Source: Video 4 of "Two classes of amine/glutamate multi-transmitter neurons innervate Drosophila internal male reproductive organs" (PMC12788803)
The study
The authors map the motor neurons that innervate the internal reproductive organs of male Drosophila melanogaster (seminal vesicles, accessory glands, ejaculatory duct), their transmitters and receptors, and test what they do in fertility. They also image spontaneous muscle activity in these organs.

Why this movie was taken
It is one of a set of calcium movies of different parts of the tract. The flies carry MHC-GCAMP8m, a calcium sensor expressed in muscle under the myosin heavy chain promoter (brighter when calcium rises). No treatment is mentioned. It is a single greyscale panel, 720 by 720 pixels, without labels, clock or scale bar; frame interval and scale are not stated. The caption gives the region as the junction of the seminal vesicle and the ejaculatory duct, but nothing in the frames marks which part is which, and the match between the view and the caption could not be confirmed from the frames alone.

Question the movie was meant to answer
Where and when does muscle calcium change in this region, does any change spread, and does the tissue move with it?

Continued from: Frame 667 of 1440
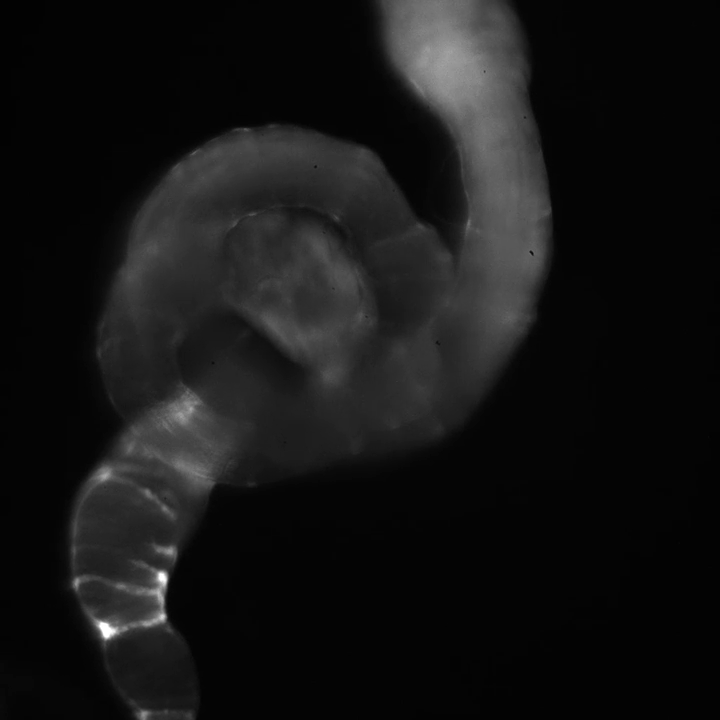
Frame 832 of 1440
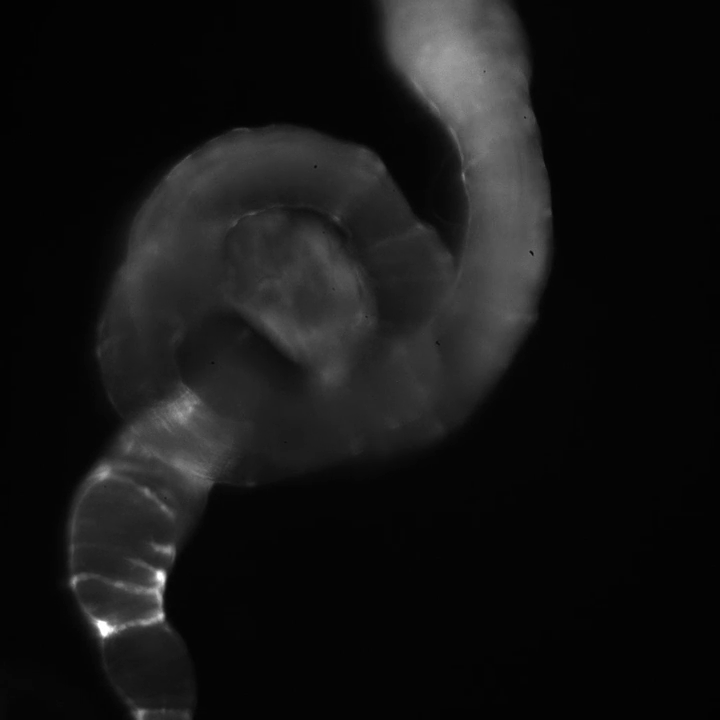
The narrow tube swings rhythmically. Four small swings toward its concave side peak near frames 670, 706, 739 and 778, about 30–40 frames apart and each smaller than the earlier single ones, before the tube settles back toward its convex side by the end. A repeating pull from beyond the view fits this regularity; an elastic rebound after the strong contraction near the waist is less likely, because the swings hardly weaken at first. Local fibres fire only late: paired spots at the tube's edges near the coil around 766, then a line across the lower bulge from 778, after the last swing has begun. Its established bands and waist are unchanged, so these fibres are not needed for the rhythm.

Ring fibres of the wide tube keep firing briefly at changing levels, and the activity ends in the straight limb near its widening. Early on, GCaMP8m sharpens several parallel lines across the coil beside the persistent one. In the limb, sites near the cleft with the coil, at mid-limb and below the widening are active in overlapping bouts, and finally several rings light together near the widening. Distant sites active at once argue against one wave climbing the limb. The limb keeps its calibre, so this still looks like weak, local tone.

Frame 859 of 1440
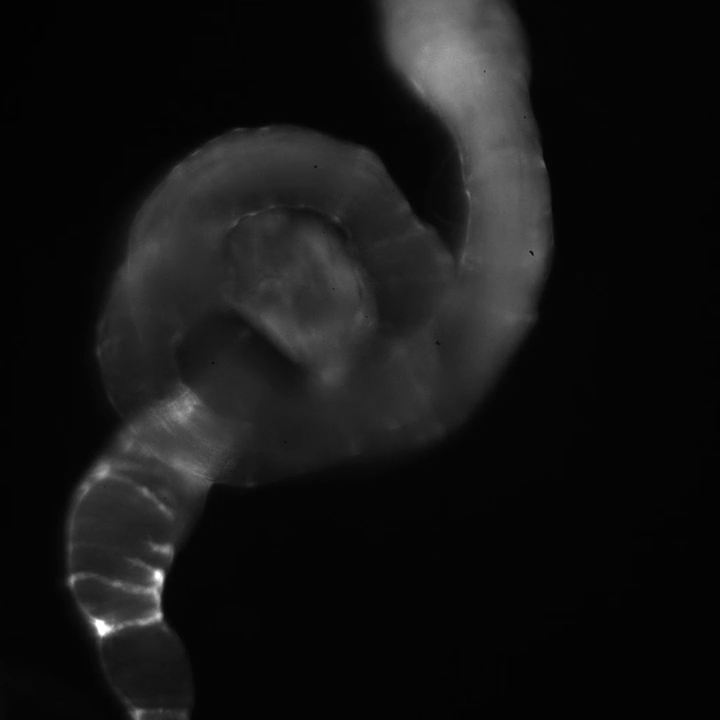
Ring fibres in the wide tube's straight limb let one group's calcium fall, then fire again at other levels. The rings near the widening fade early while a point persists on the outer wall at mid-limb. GCaMP8m next sharpens a line across the coil, some way from the persistent one, and this fibre fades before the straight limb's inner wall brightens again. Finally, a line crosses the upper limb and its outer-wall end brightens, while inner-wall points persist at mid-limb. The line spanning the tube fits activation along a whole ring fibre; the brighter outer end may be spread along it or simply the fibre seen edge-on. Overlapping activity at separate levels again argues for local recruitment rather than one travelling wave, and the limb's calibre does not visibly change.

The narrow tube shifts toward its convex side over the second half of the interval, by about 2% of its width, and is still moving at the end. During this shift, from about frame 853, GCaMP8m brightens two spots on the convex wall beside the band nearest the coil, probably fibres seen edge-on. The shift begins before they light, so they may reinforce it but did not start it. The other bands and the waist are essentially unchanged.

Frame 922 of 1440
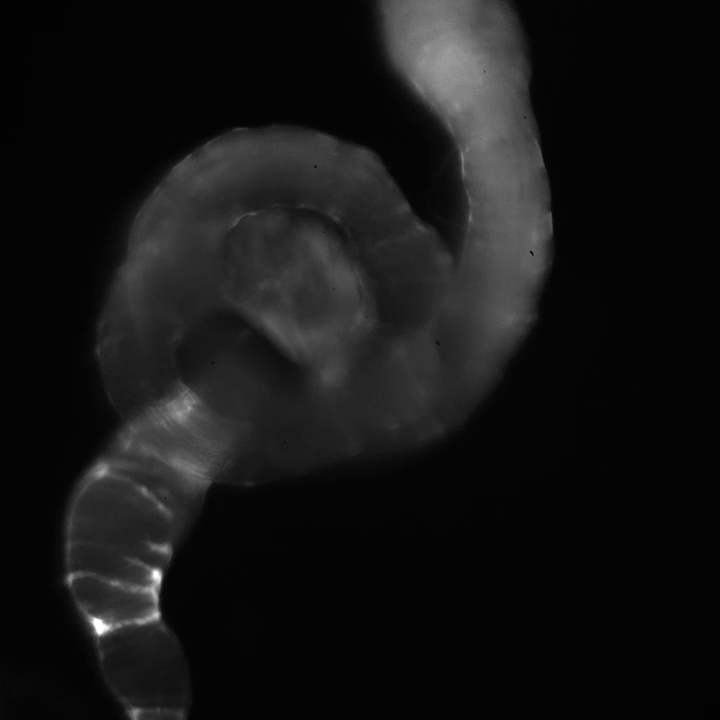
Ring fibres in the wide tube alternate between brief firing in the straight limb and in the coil, and the interval closes with a stronger group in the limb. The points from the last note give way to bright points on both walls of the upper limb, which soon fade. GCaMP8m then rises in several strips across the coil, away from the persistent line, so adjacent fibres may be recruited there together. After a line crosses the upper limb, extra lines sharpen beside the persistent one and then weaken. Finally, from about frame 913, a group lights in the upper limb, with rings spanning the tube between bright walls, and by 919 rings at mid-limb join it. Recruitment passes between neighbouring rings here, though the order elsewhere jumps between sites. The limb keeps its calibre even with this larger group.

The narrow tube finishes its shift early on, then holds almost still until a small further step toward its convex side at the end. With that step, from about 916–919, a fibre lights across the tube just beyond the waist, brightest at the convex wall. The coincidence suggests a local contraction, although an outside pull at the same moment is possible. The established bands and waist are unchanged.

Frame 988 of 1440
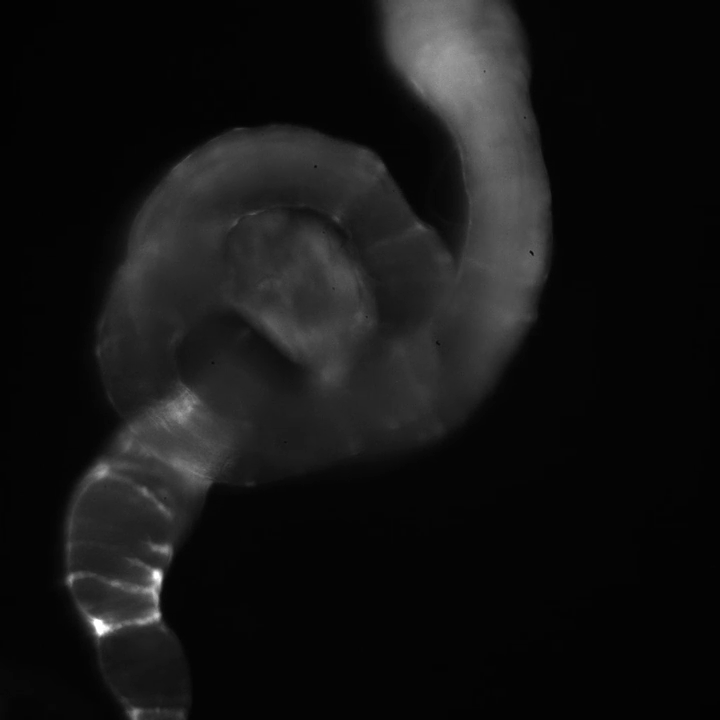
Ring fibres in the wide tube's straight limb pass their large group's activity downward, then fire in smaller sets. The upper rings fade as mid-limb rings and then, by about frame 940, rings near the cleft with the coil light on both walls. This runs away from the widening over about 20 frames and fits a short spread between neighbours, or groups firing in that order. After a fainter spell with a curved line near the widening, several rings light together at mid-limb and upper limb near 970, so that activity does not repeat the descent. By the end a single ring low in the limb is still lit, while a strip brightens across the coil's shoulder. Adjacent coil fibres were active together in the last interval too, so they may be repeatedly recruited groups.

The persistent line regains its bright wall end, again suggesting changing calcium. The limb keeps its calibre.

The narrow tube's fibre just beyond the waist loses most of its calcium by about frame 960. The tube completes its small step and then eases back only slightly, so most of the displacement outlasts the fibre's signal. Its bands and waist are unchanged, and the new position is probably a resting one.

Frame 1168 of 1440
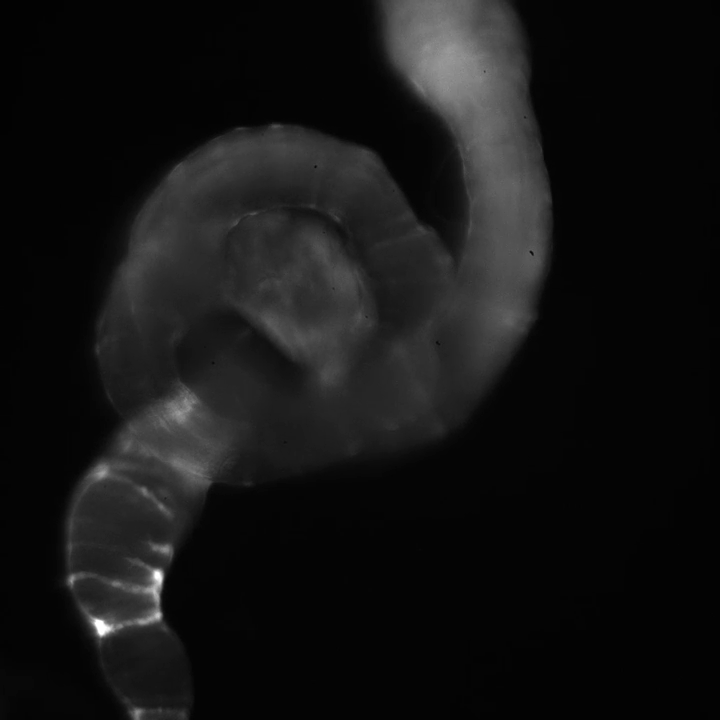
Ring fibres in the wide tube keep firing in brief local bouts while the narrow tube is nearly still, so the two activities look largely independent. The coil's shoulder group loses its calcium early, as GCaMP8m lights rings at several levels of the straight limb. The limb goes nearly quiet, then fires near the widening, at mid-limb on the inner wall and higher on the outer wall, and later near the cleft with the coil, with an outer-wall point at a similar level. By the end short lines sharpen beside the coil's persistent line. The later sites could suggest descent, but the earlier simultaneous activity at separate levels favours local recruitment. The limb's calibre does not visibly change.

The narrow tube creeps slowly toward its convex side for most of the interval. Then, from about frame 1156, it starts back toward its concave side, and the movement is still under way at the end, with its bands and waist unchanged and no new fibre lit. The pull seen earlier has therefore not stopped for good; after a long pause another swing is probably beginning.

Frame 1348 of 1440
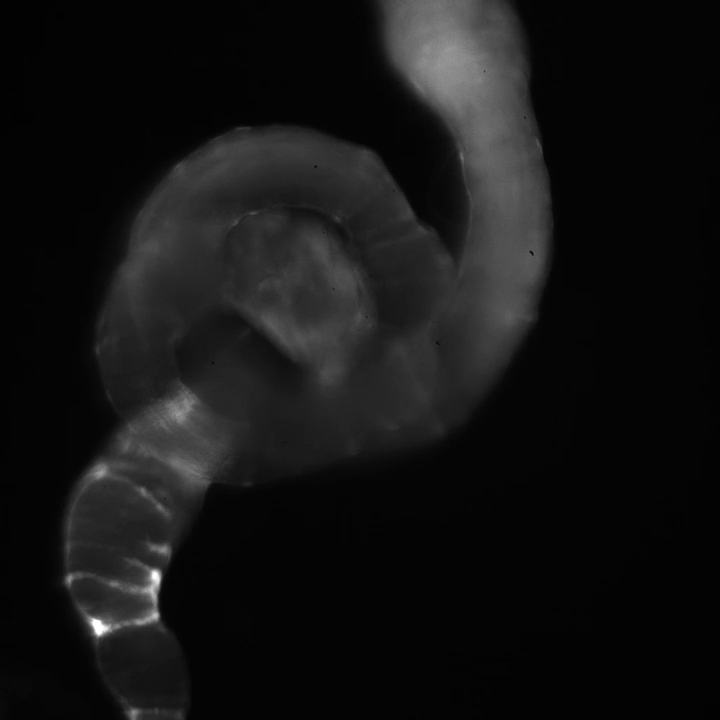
The narrow tube completes a full swing early in the interval, and later a bulge fibre fires and narrows the wall without one. The swing toward the concave side peaks near frame 1180, with no fibre lighting in the view, and most of the return takes about 15 frames before slow creep toward the convex side. Near 1288, GCaMP8m abruptly brightens a line across the bulge, between the band nearest the coil and the short inner-wall band. It lies a little nearer the coil than the bulge fibre that fired before, so it is probably a neighbour. The bulge narrows there by about 2% over the next few frames and widens again as the line fades, which shows that one fibre's calcium can be followed by a local squeeze. The tube makes only a slight convex-side movement then, so local firing and large swings are separable. The established bands and waist are essentially unchanged.

Ring fibres in the wide tube keep firing locally: lines cross the upper straight limb as others mark the coil, then an inner-wall point lights in the limb. After several rings light together near 1309 and a quieter spell, points brighten on both limb walls. No front connects limb and coil, and the limb's calibre does not visibly change.

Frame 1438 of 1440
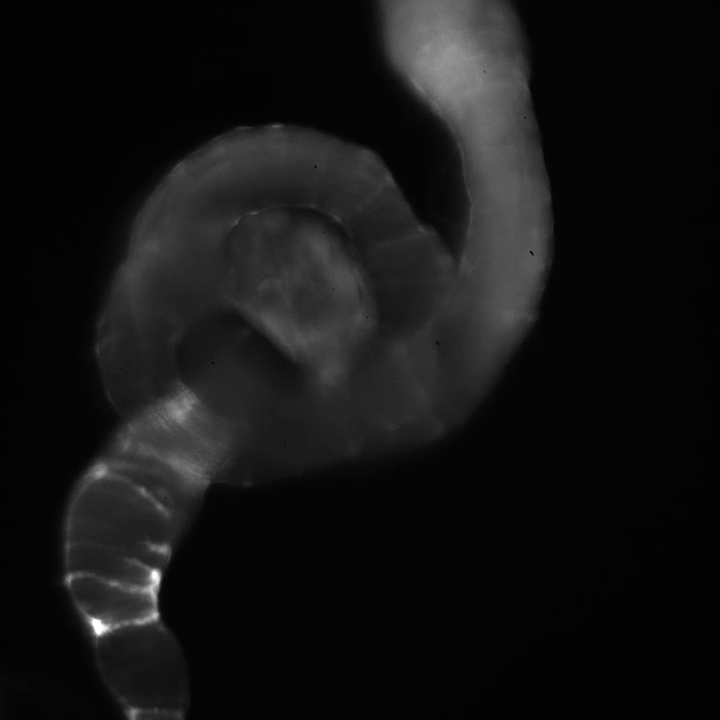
Ring fibres in the wide tube keep firing locally to the end of the movie, and many sites are active repeatedly. GCaMP8m first marks points on the straight limb's walls, then mid-limb points and a line near the widening while another line sharpens across the coil. The mid-limb signal fades as the upper inner wall brightens, then a line spans the limb with bright ends on both walls. The two wall ends of one upper-limb ring have fired together about 18 times over the movie, nearly always within 3 frames of each other, which is strong evidence that calcium rises along whole rings. By the end the second coil line and points low in the limb appear. The returns show particular fibres or small groups firing again and again, at irregular intervals, with no wave joining limb and coil.

The limb keeps its calibre. The narrow tube stays almost at rest, but a fibre beside its band nearest the coil lights near frame 1369–1372 and fades over about 30 frames without a swing; the other bands, waist and bulge are unchanged. The wide tube's activity therefore probably supports tone more than propulsion; the force behind the earlier concave-side swings remains unidentified.

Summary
Muscle around these tubes contracts when cytosolic calcium rises, which narrows the lumen or holds tone. GCaMP8m reports two patterns of activity. No frame interval is given, so times are frame numbers.

In the wide tube, single ring fibres or small groups fire briefly from the start to the end. Each site fires again and again, roughly every 35–65 frames but irregularly, yet the tube keeps its calibre. This probably supports tone more than propulsion.

In the narrow tube, strong bands and a waist persist throughout, so sustained calcium cannot be told from abundant sensor. Between them, thin fibres fire now and then (near 34, 40, 94, 499, 592, 607, 619, 766, 778, 853, 919, 1288 and 1369). The tube swings toward its concave side at 46, 97, 334, 490, 574 and 616, then four times at 670–778, and once more at 1180. Each swing is at most about 5% of its width.

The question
The movie answers this largely. Where and when is clear: ring fibres of the wide tube fire locally throughout, and narrow-tube fibres fire rarely at scattered levels.

Calcium extends along whole rings: opposite wall ends of one ring fired together about 18 times. It also spreads over a few neighbouring rings within 20–30 frames, toward the widening at 325–355 and away from it at 922–940. No wave crosses the whole view, and none joins coil and limb, although a companion caption mentions peristaltic waves for this movie.

Tissue movement follows visible calcium in places. When fibres near the narrow tube's waist fired at 619, the wall narrowed by about 6% and the tube bent toward its convex side; the bulge narrowed by about 2% with a fibre at 1288. Most concave-side swings start with no local rise in view, so their force probably comes from elsewhere. The wide tube does not visibly narrow, and the frames do not settle which organ is which.

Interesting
1. The wide tube's rings are repeat performers, each on its own irregular schedule. I am sure they recur. Fibres may be spontaneously active and weakly coupled, or share motor input. Fibre-by-fibre traces before and after blocking motor neuron output, then gap junctions, would test this.

2. The narrow tube's swings become rhythmic at 670–778, about 30–40 frames apart, then pause until 1180. This fits a recurrent pull by unseen muscle. I am sure of the timing, unsure of the cause. Wider-field imaging, then cutting the tube beyond the waist, would locate the force.

3. The narrow tube's thin fibres fire rarely between bands that stay bright, and two of these events, at 619 and 1288, narrow the wall. I am fairly sure of both. Neighbouring fibres may differ in control or in sensor content. Ratiometric calcium imaging and staining of nerve terminals would separate these.

